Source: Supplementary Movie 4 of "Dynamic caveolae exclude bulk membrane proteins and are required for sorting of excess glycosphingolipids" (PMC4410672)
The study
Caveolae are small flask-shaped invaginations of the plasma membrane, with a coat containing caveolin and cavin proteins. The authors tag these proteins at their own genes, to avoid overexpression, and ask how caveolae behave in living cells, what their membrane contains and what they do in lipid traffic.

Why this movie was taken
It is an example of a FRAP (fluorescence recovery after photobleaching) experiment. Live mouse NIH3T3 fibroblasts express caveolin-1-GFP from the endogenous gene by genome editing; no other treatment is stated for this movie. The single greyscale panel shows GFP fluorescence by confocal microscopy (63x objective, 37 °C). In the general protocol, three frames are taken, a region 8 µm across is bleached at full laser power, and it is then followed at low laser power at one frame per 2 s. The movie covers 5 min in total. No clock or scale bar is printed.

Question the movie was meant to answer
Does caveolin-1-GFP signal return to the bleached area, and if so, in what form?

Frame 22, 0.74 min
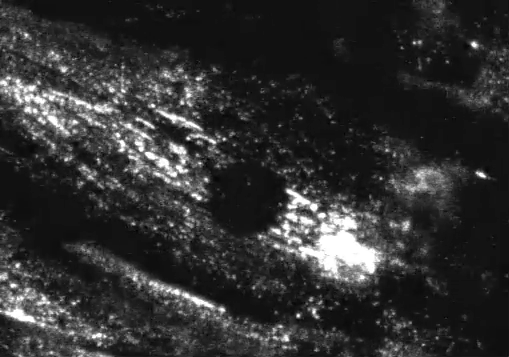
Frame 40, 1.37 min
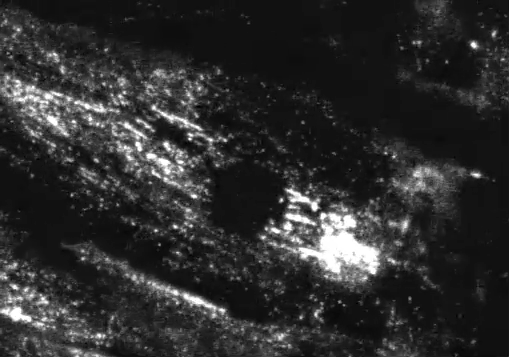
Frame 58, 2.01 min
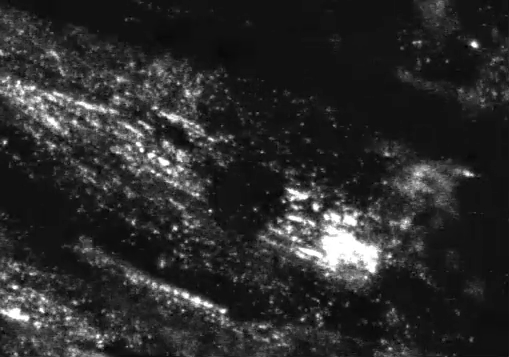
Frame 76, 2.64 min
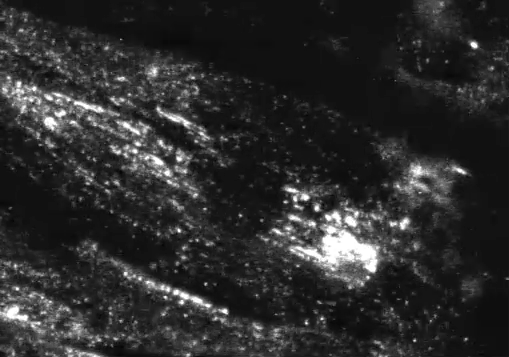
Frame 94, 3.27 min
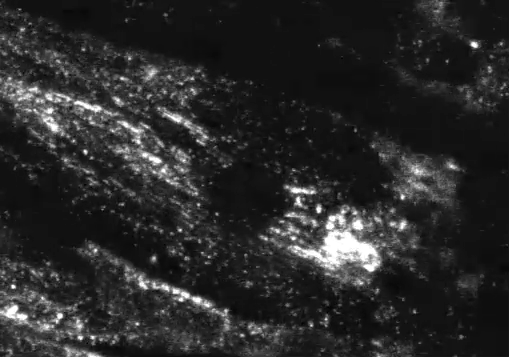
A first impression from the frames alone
Fast and confined caveolin units share the same bleached membrane and touch. Seen: a bright punctum stays in place from about 1.5 to 2.3 min. At 1.55-1.69 min another bright spot lies beside it and touches it. According to the notes, a similar spot is about 1.6 µm away 2 s later. Inference: if this is one object, about 0.8 µm/s fits motor-driven transport and not diffusion of a membrane-anchored coat. The contact could be a chance passage, transient docking, or division of one structure. With the surroundings dark, the bleach reveals single-unit behaviour that is hidden in the dense field.

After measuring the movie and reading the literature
Moving caveolin spots pass beside stationary ones
In a patch of one cell cleared by bleaching, bright caveolin spots repeatedly appear beside a spot that stays put for about 50 seconds, but the frames are too far apart to tell docking or splitting from a passing encounter, and most stationary spots show no such encounter.

What would decide this cannot be run here: faster imaging, cavin and cytoskeleton labels, a surface quencher. The tests that could be run are mixed.

Most caveolae are immobile, so after bleaching a patch of NIH3T3 membrane, returning caveolin-1-GFP appears as single bright units on black. The first reader saw one unit stay put while another touched it and left fast.

The observation holds, in one event in one cell. A punctum appears at frame 43, stays within a few tenths of a micrometre for about 51 s, and is gone by frame 68. At frame 45 a second spot lies 0.67 µm away; at frames 48 and 49 two spots share one outline, 0.37-0.49 µm apart. At frame 50 the companion is gone and a bright spot lies 1.55 µm away. Drift and saturation do not explain it. 'Touch' means only that images overlap.

The stronger reading is weakened by something the reader missed. The displaced spot appears where another stationary punctum already was and fits better as two components. A carrier may have moved onto it, or something may have entered focus there. The overlap also spoils the brightness test. Division is unlikely, because a separate bright spot is present at frames 45 and 47. Fusion is unsupported. Motor transport is untested: implied speeds vary from 0.08 to 0.73 µm/s with reversals.

Is the meeting more than chance? Bright spots come close to 4 of 17 persistent puncta; 13 have none. The number of puncta contacted does not exceed a time-shift control (p=0.12-0.68). The number of contact-frames does for bright spots (p=0.024-0.033) but not when dim ones are included (p=0.44). A local test at this punctum gives p=0.15, and a post hoc test around both stationary puncta p=0.016. Contacts thus come in bursts at a few sites, as one lingering object would give. That is suggestive, not proof of docking. In a second pairing, frames 120-134, the dim spot keeps roughly its brightness where the two can be resolved.

In Movie 3 one carrier runs and then stops, so in that one case fast and confined are states of a single unit. Contacts cannot be tested in the other, dense movies.

The paper already reports static and motile structures, vesicular recovery in this movie, and speeds to 0.5 µm/s. PMC8800513 defines 'dwelling' and 'go and dwelling' caveolin vesicles with similar speeds and dwell times. What is left as new is only the close approach, and its meaning is open.

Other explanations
1. Transient docking or shuttling of one carrier between dwelling puncta (about 17%). For: bursts of bright contact (p=0.024-0.033); p=0.016 around A and B; pairing lasting several frames in the second case. Against: 13 of 17 persistent spots have no bright contact; number of spots contacted no more than control; p=0.15 at A; one ambiguous path.
2. Independent appearances from out of focus (about 15%). For: 83 of 161 linked tracks last one frame; A itself appears and vanishes within a frame or two; raised local background in frames 46-47 (26 and 32); the displaced spot coincides with B. Against: no spot of S>1300 near A in frames 30-42 or 54-66, so the bright positions cluster in time.
3. Division of one structure (about 2%). Against: a separate bright spot is already present in frames 45 and 47, and A is not dimmer after separation (1186 in frame 45, 1522 in frame 50). A does fall to 752 and 585 in frames 52-53, which I cannot explain.
4. Fusion at frames 53-54 (about 1%). For: 585 + 1479 becomes one spot of 1869. Against: later values 1188-1829 fit the bright spot alone.
5. Display or compression artefact: not the source of the pair (no drift or saturation), but it limits photometry.

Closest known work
Nearest: PMC8800513 (passages opened). In U2OS cells Cav-1-mEGFP vesicles are 'dwelling' or 'go and dwelling' (at least 0.2 µm/s, then dwelling 50-200 s) along actin filaments. Same: two behaviours, similar speed and dwell. Differs: actin labelled, no bleach, no contact between puncta in the passages read. Left as new: only the close approach of a bright spot to a dwelling one, unproven as docking.
PMC9929934 (passages opened): stable caveolae with slow diffusion and occasional directed leaps; others fast in plane or in and out of TIRF. No contacts in the passages read.
PMC7239661 (passages opened): same classes; LacCer raises FRAP recovery.
PMC7939723, PMC7054752 (passages opened): reviews citing Pelkmans and Zerial 2005 for short-range fission and fusion with the plasma membrane; that original was not found and not opened.
PMC7650580 (passages opened): vimentin arrests Cav-1 vesicle motility.
PMC8076160 (search opening only): Cav-1 vesicles slide along actin.

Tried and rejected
Brightness sums for fusion or division: equivocal (B overlaps the displaced spot, 12% spot noise, unknown display scaling). Local chance test at A: p=0.15, against association. Time-shift control over 17 spots: number of spots contacted not above chance at any threshold (p=0.68, 0.21, 0.12); contact-frames above chance only for bright spots (p=0.033, 0.024), not for S>600 (p=0.44). Rotation control: low p but confounded by the bright mass at lower right. Three thresholds were tried and not corrected for; contact-frames are correlated in time. Automatic linking in Movie 1: unusable. Movies 2 and 5 were only looked at as frames. Directed run: reversals, no straight path. My earlier wording that the supplementary FRAP figure covers overexpressed protein only was wrong; it shows both.

